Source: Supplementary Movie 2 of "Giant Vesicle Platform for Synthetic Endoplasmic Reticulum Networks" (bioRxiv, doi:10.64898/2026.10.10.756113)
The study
The authors add purified membrane GTPases (fruit fly atlastin, or yeast Sey1) to giant unilamellar vesicles, cell-free lipid-bilayer vesicles typically about 10 µm in size, and use confocal microscopy to see what shapes the membranes take with different lipid compositions and with or without GTP.

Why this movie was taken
It gives an extended view of a sample shown in a still figure. The vesicles are POPC only, without cholesterol. The outside solution contains Drosophila atlastin, 40 mM GTP and 5 mM Mg2+. There are no cells. Green is Oregon Green attached to part of the atlastin, so it shows where labelled protein is, on membranes or in solution; there is no separate lipid dye. Single panel. The printed scale bar reads about 11 µm. No clock is printed and the frame interval is not stated; whether the sequence is a time series, a focus series or a moving field is not stated. The grey and red strip at the bottom looks like a video-player bar, not sample.

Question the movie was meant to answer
What shapes do cholesterol-free membranes take with atlastin and GTP, and do those shapes change during the recording?

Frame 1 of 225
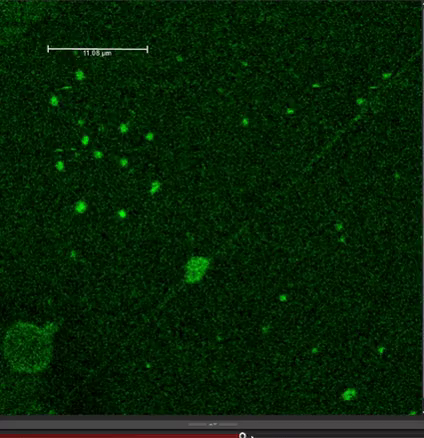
Drosophila atlastin is a membrane-anchored GTPase that in cells joins ER tubules. From other work, GTP-driven pairing of atlastin on facing bilayers tethers and then fuses them (PMC5021524), and its hydrophobic hairpin can favour curved membrane. Here purified atlastin, GTP and Mg2+ surround POPC vesicles, with no cytoskeleton or motors from a cell to pull tubes. The experiment asks which shapes this cholesterol-free bilayer takes and whether they persist.

Labelled atlastin is already associated with several kinds of structure. A roundish vesicle about 5 µm across carries a short protrusion; its rim stands about twice as far above background as its interior, so atlastin has bound the membrane, and the interior signal may be enclosed protein or membrane above and below the section. A compact body nearly 3 µm long tapers into faint threads on opposite sides. Those threads roughly align with a fainter straight line farther out, suggesting one membrane tubule tens of micrometres long with a swelling along it, though the gaps leave continuity unproven. The puncta of about 1 µm or less could be small vesicles, tubules seen end-on or protein aggregates; the view moved during this scan, so the streaks are smears and several clustered puncta are recorded twice. No branched network is evident, and one frame cannot show whether atlastin's GTP cycle made these shapes.

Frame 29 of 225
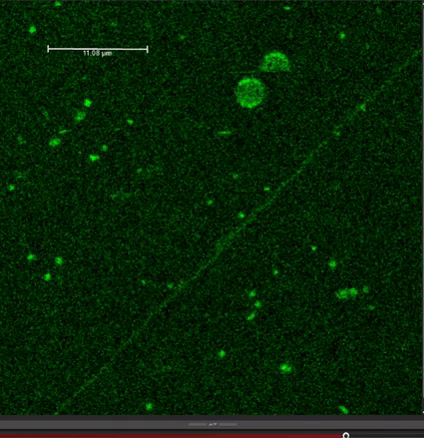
The atlastin-bearing membrane tubule is now traceable almost without a break for more than 50 µm, which strengthens the earlier suggestion that the threads beside the compact body belonged to one structure. That body and the neighbouring puncta shifted together along the line while keeping their spacing, so the view is travelling along the tubule; it did not grow or shed its swelling here. Its near-straight course suggests tension, perhaps from distant attachments or past flow, and a faint widening along it could be a small local membrane reservoir. No branch or three-way junction appears, although several puncta lie on or close to it.

A round vesicle about 3 µm across has come into view with labelled atlastin enriched at its rim, consistent with membrane binding. The flat-cut half-vesicle beside it is probably the same vesicle recorded twice as the view moved, so the pair is not evidence of tethering or fusion. Tubule and sphere coexist, but GTP-dependent remodelling remains unshown.

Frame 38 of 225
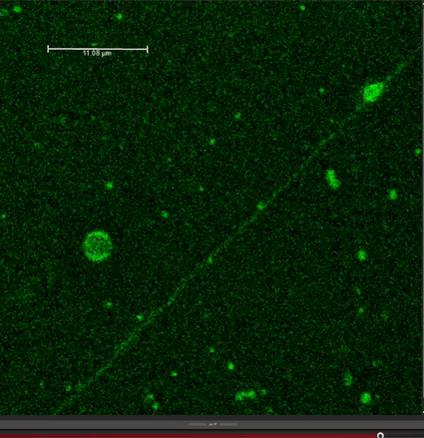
The atlastin-bearing tubule keeps its shape here while the view travels further along it. Its faint widening and two attached puncta move in step with the spherical vesicle and the off-tubule clusters, so nothing is seen sliding, branching or fusing. Most of these objects are probably settled on or near the chamber surface, since free submicrometre particles should wander, though the elapsed time is unknown.

A lemon-shaped swelling nearly 3 µm long has come into view, with the tubule leaving both tapered ends. It resembles the first body and, if the view has kept its direction, is probably a second one. That shape suggests a membrane reservoir drawn out by tension, but a trapped vesicle is possible, and its strong atlastin signal could reflect more membrane or more protein.

Only one spherical vesicle remains, supporting the double-recording explanation; two earlier tubule puncta were probably also one recorded twice. Tubule, swelling and sphere coexist without demonstrated GTP-driven change.

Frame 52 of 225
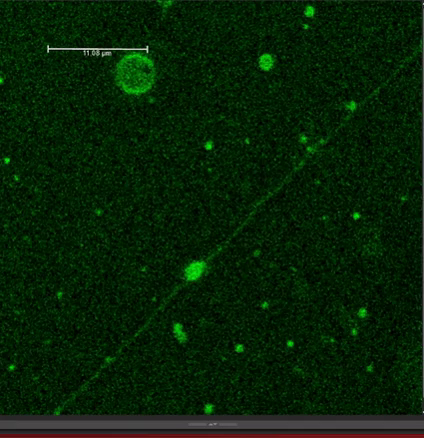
The atlastin-bearing tubule persists as a narrow, unbranched thread, and the view follows it for nearly 30 µm more. The swelling stays in line with membrane leaving both sides, so a stable membrane reservoir or a trapped vesicle both remain possible. It seems to near the two-lobed cluster, but everything above that cluster shifts equally while everything below stays put: the view moved partway through a scan. A flat fragment that briefly appeared beside the swelling was probably the same body recorded twice, not a bud.

Another sphere, about 4.3 µm across, enters with atlastin strongest at its rim. Its interior also looks brighter than the surroundings, perhaps from enclosed protein or out-of-focus membrane. Several puncta lie on or beside the newly seen tubule, but none visibly dock, fuse or start a branch. Without cholesterol, tubule and spheres both carry atlastin here, and neither converts into the other; whether GTP turnover made the tubule stays open.

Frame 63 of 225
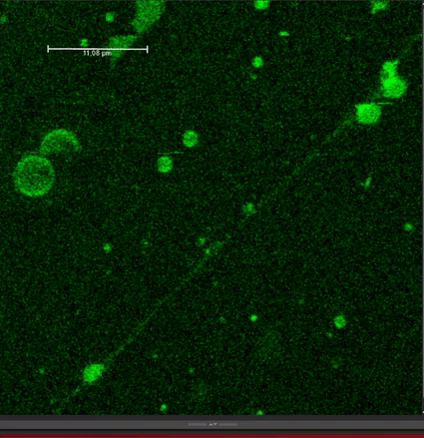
The atlastin-bearing tubule now leads to another bulky membrane body, so it joins at least two swellings and is not one bead on a bare thread. The new body, nearly 3 µm across with a smaller lobe attached, lies about 38 µm along the tubule from the lemon-shaped swelling; a faint thread seems to continue beyond it. It could be a parent vesicle, a membrane reservoir or clustered vesicles, and its strong signal could mean stacked membrane or concentrated protein.

The membranes first stayed put, then shifted together as the view moved along the tubule. The apparent pairs (the rimmed sphere with its crescent, the two small vesicles and the two bright bodies) share one offset, so each is one object recorded twice, not docking or fission. The tubule between the bodies looks fainter and broken, probably because parts leave the focal plane; rupture is not shown. Bright membrane entering near the edge is also recorded in displaced pieces, so its tapered outline cannot yet be read as a shape. No GTP-driven remodelling is visible.

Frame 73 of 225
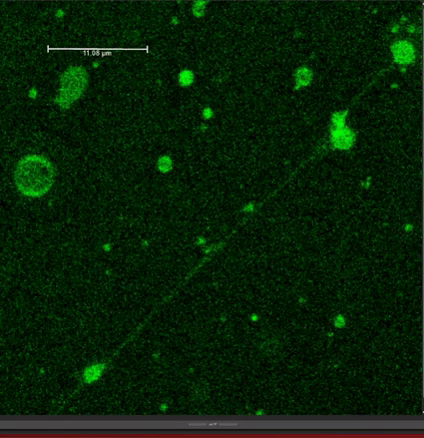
The atlastin-bearing tubule now joins a longer chain. It enters the bright body on one side, and from the pointed tip of that body's smaller lobe a faint, slightly bowed thread runs about 7 µm to or very near another roundish body nearly 3 µm across. The drawn-out tip suggests the lobe's membrane is continuous with the tubule under tension, though a vesicle docked there or crossing in projection is possible.

The earlier gaps toward the lemon-shaped swelling are mostly filled by faint signal, which argues against rupture. With the view now settled, every duplicate has resolved into one object, and the displaced bright pieces prove to be one pear-shaped membrane body about 5 µm long.

A rimmed vesicle about 2 µm across carries a small attached bead, perhaps a tubule stub, bud or docked vesicle. The sphere and swelling keep their positions and shapes, so no GTP-driven remodelling is visible.

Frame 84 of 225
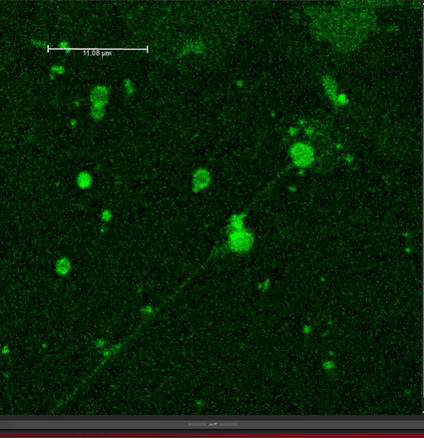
The atlastin-bearing membrane chain holds its form while the view travels about 16 µm further along it. Both bulky bodies, their thread and the puncta shift by the same amount, so the tubule is neither lengthening nor pulling the bodies together. The thread now traces almost to the rim of the round body, strengthening the case for a connection, though docking remains possible. No clear tubule appears beyond it, so this body may be an end anchor, or the tubule may leave focus.

Three small puncta keep their arrangement around that body, suggesting they are tethered to it or stuck to the surface. A pair of touching vesicles, roughly 2 and 1.5 µm across, is now fully in view; atlastin tethering could explain the contact, but no fusion is seen. A hazy patch about 7 µm wide may be a giant vesicle mostly out of focus. The bead on the rimmed vesicle looks less distinct, perhaps through wobble or focus; merging is not shown.

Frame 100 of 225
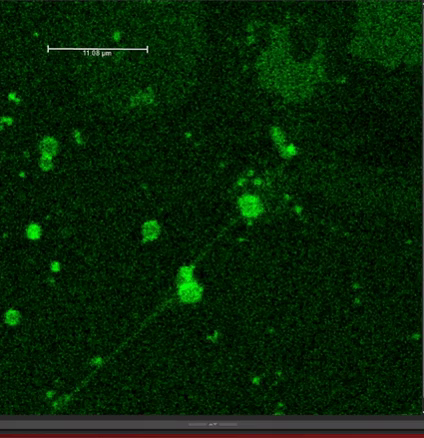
The atlastin-bearing chain holds its shape as the view travels about 8 µm further along it. Both bulky bodies, the tubules joining them, the puncta and the free vesicles shift together. The bright body briefly seemed to split, with a bar joining the halves, but that was the view jumping mid-scan, so it is neither fission nor a new bridge. The touching vesicles stay two, and the bead on the rimmed vesicle is still there, so no merging occurred.

The hazy patch, now fully in view, has a notch about 3 µm wide and no bright rim, so my earlier idea of a single out-of-focus sphere fits less well. It could be a vesicle that burst and spread flat on the chamber surface, or an adhered vesicle cut near its base; a second, larger patch is entering beyond it. Beside them lies a much fainter, evenly filled disc about 15 µm across with a brighter spot near one edge, probably a giant vesicle sectioned well away from its equator. Adhesion of this kind might anchor tubules, but no thread visibly reaches any of the three.

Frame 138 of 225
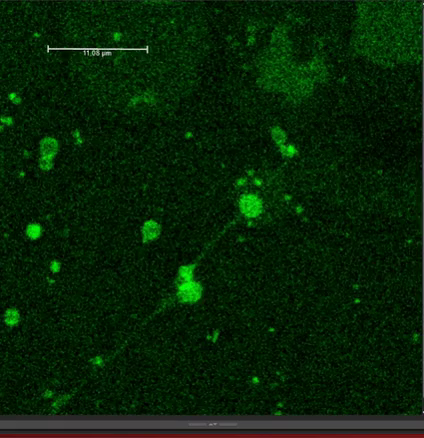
The atlastin-bearing membranes hold their arrangement while the view stays still through five successive scans, giving the clearest test of shape stability so far. The two bulky bodies stay about 11 µm apart with the thread between them, so the chain is neither contracting nor pulling in membrane. The touching vesicles keep a boundary, the bead stays on its rimmed vesicle, and the puncta around the round body neither merge nor drift away. Atlastin and GTP were supplied, yet these contacts do not progress to visible fusion. With the yeast relative Sey1p, most tethered liposomes likewise never fused and stayed tethered without further GTP hydrolysis (PMC5562884); stable tethering could explain the contacts here too, though simple sticking is possible.

The round body is not the end of the chain. Taken together, the repeated scans show a faint thread passing its small puncta and reaching the brighter lobe of the elongated body beyond, about 7 µm away, so three bodies are probably linked. That elongated body, about 4 µm long, alternates between rod-like and lobed, probably wobbling.

The tubule on the other side of the bright body dims by about a quarter but stays traceable, while the thread between the bodies keeps its signal, so slight undulation out of focus is likelier than rupture or bleaching. The notched patch keeps its outline, consistent with membrane adhered to the surface.

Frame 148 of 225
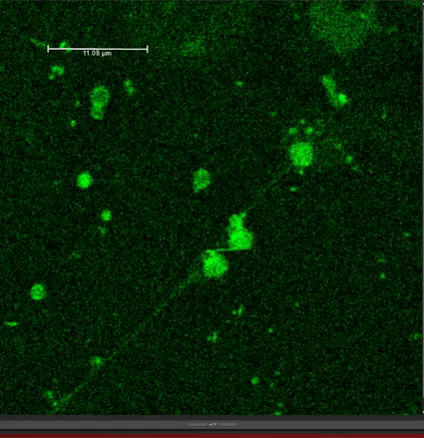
Nothing new happens to the atlastin-bearing membranes here, because these images are the earlier scans shown again in reverse order, with the same background grain. The tubule stretch beyond the bright body looks clearer, but only because scans taken before it dimmed are being replayed; it is not evidence that the tubule faded and then recovered. The wobble of the elongated body between rod-like and lobed is likewise the one already seen.

The bright body's apparent split, with its joining bar, is the same scan that preceded frame 100, in which successive bands were displaced by zero, about 4 and about 8 µm as the view moved. It is one body recorded during motion, neither fission nor a new bridge.

The chain, touching vesicles and puncta therefore gain no further time in which to fuse, branch or change shape. Stability still rests on the five scans already seen, and the faint haze beside the round body remains only a possible patch of adhered membrane near the chain.

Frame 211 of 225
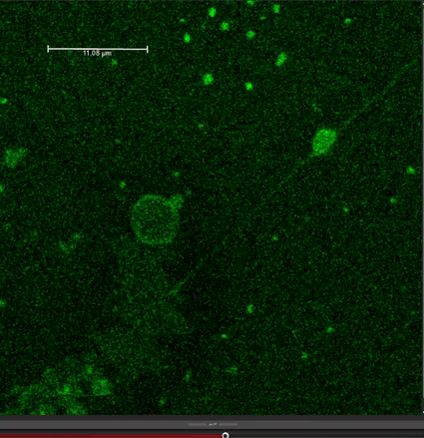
One end of the atlastin-bearing tubule now has a plausible anchor. The journey back along the tubule only replays the earlier scans in reverse, ending on the opening image, so it does not show that the tubule survived. The view then reaches sample not seen before, probably recorded just before the opening frame.

The 5 µm vesicle with its short protrusion lies in the same place relative to the 3 µm swelling as at the start, so this is the same pair. From the swelling the tubule runs nearly straight for about 24 µm, faint in places, then brightens slightly where it meets a diffuse, atlastin-labelled haze that extends from the vesicle. Beyond lies a clumpier patch at least 11 µm wide. Both could be membrane spread on the surface or clustered vesicles; adhered membrane could hold the tubule taut, though overlap in projection is possible.

Atlastin marks the vesicle's rim more strongly than its interior, much as in the opening image, and the protrusion has neither detached nor been absorbed between the two scans. I see no branch or fusion.

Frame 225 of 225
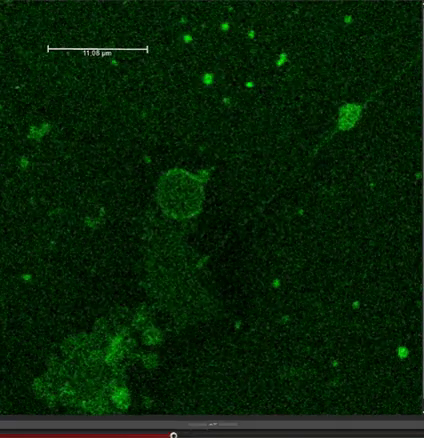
The atlastin-bearing POPC membranes near the tubule's end keep the same mixed state: sphere, tubule with swelling, and clumped membrane. Playback still seems to run backward, so this last image is probably the earliest recorded. After the view shifts about 4 µm, the vesicle, swelling and haze stay put; the puncta beyond the swelling seem to jump in the last frame only because the view moved partway through that scan.

The clumpy patch, now more fully seen at about 14 µm wide, contains rounded lobes and a roughly 2 µm rimmed vesicle. That favours clustered vesicles over a flat sheet, perhaps tethered by atlastin, though aggregation is possible. The tubule's brighter end still meets the haze. Its middle is faintest in the last image while both ends hold their line, so in recorded order the middle probably came into focus; this is not rupture.

The vesicle's rim curves into its protrusion, which tapers to a point, suggesting continuous membrane drawn outward rather than a docked vesicle. Cholesterol-free membranes thus form tubules here, but I saw no branching, fusion or lasting shape change, and this movie alone cannot show whether GTP made them.

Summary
Drosophila atlastin is a membrane-anchored GTPase that, from other work, uses GTP to tether and fuse membranes (PMC5021524). Here labelled protein marks spheres, threads, swellings and clumps of POPC membrane. A faint thread leaves a compact body on both sides (frame 1) and is soon traceable as one unbranched tubule for more than 50 µm (frame 29). Following it leads to a lemon-shaped swelling (frames 38–52), then to two bulky bodies about 11 µm apart and apparently joined by a thread (frames 63–100), with a fainter thread on to a third, elongated body (frames 100–137). While the view stays still for five scans, these keep their spacing and touching vesicles stay separate. From frame 138 to 210 the same scans are replayed in reverse, so nothing there is new. Frames 211–225 add the tubule's other end, near a haze and clumped vesicles, probably recorded before frame 1. Stitched together, the tubule runs about 165–170 µm from haze to elongated body; the authors' figure legend gives about 184 µm.

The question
Partly. Cholesterol-free membranes with atlastin and GTP appear as rimmed spheres (frames 52, 225), a long, nearly straight tubule with swellings (frames 29, 52, 84), touching vesicles and clumps (frames 84, 137, 225). I saw no three-way junction or branched network, unlike the branched network in the study's 10 mol% cholesterol sample (Supplementary Movie 3). Shapes did not visibly change beyond wobble and focus drift, best shown by frames 100–137; most apparent changes came from the moving view. The movie holds only 27 different scans, and stability is shown over five of them, for an unknown time. The replay means the tubule was not seen to survive a return visit. Supplementary Movie 1, apparently without GTP judging by the legends, shows a short, floppy tubule on a vesicle, so GTP may not be needed for tubes; its lipids may differ, so this is not a matched control.

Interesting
First, swellings sit along a taut thread (frames 52, 84). They could be membrane reservoirs still continuous with the tubule, or docked vesicles. I am fairly sure of the alignment and unsure of continuity. A lipid dye with photobleaching would test it: signal should recover from the tubule if the bilayer is shared.

Second, touching vesicles keep a boundary (frames 84–137), although atlastin and GTP were supplied. Tethering may have outlasted fusion, as reported for most liposomes tethered by the yeast relative Sey1p (PMC5562884), GTP turnover may have stopped, or they may simply be stuck together. The contact is clear and its cause is not. Lipid- and content-mixing assays, fresh GTP, and a GTPase-dead atlastin would separate these.

Third, the tubule's end meets a haze near clumped vesicles (frame 211), and a vesicle rim curves into a pointed protrusion (frame 225). Adhered membrane under flow might pull tubes without much help from GTP. This is a guess, since the haze may only overlap. Focus stacks, passivated glass and controlled flow, with and without GTP, would test it.

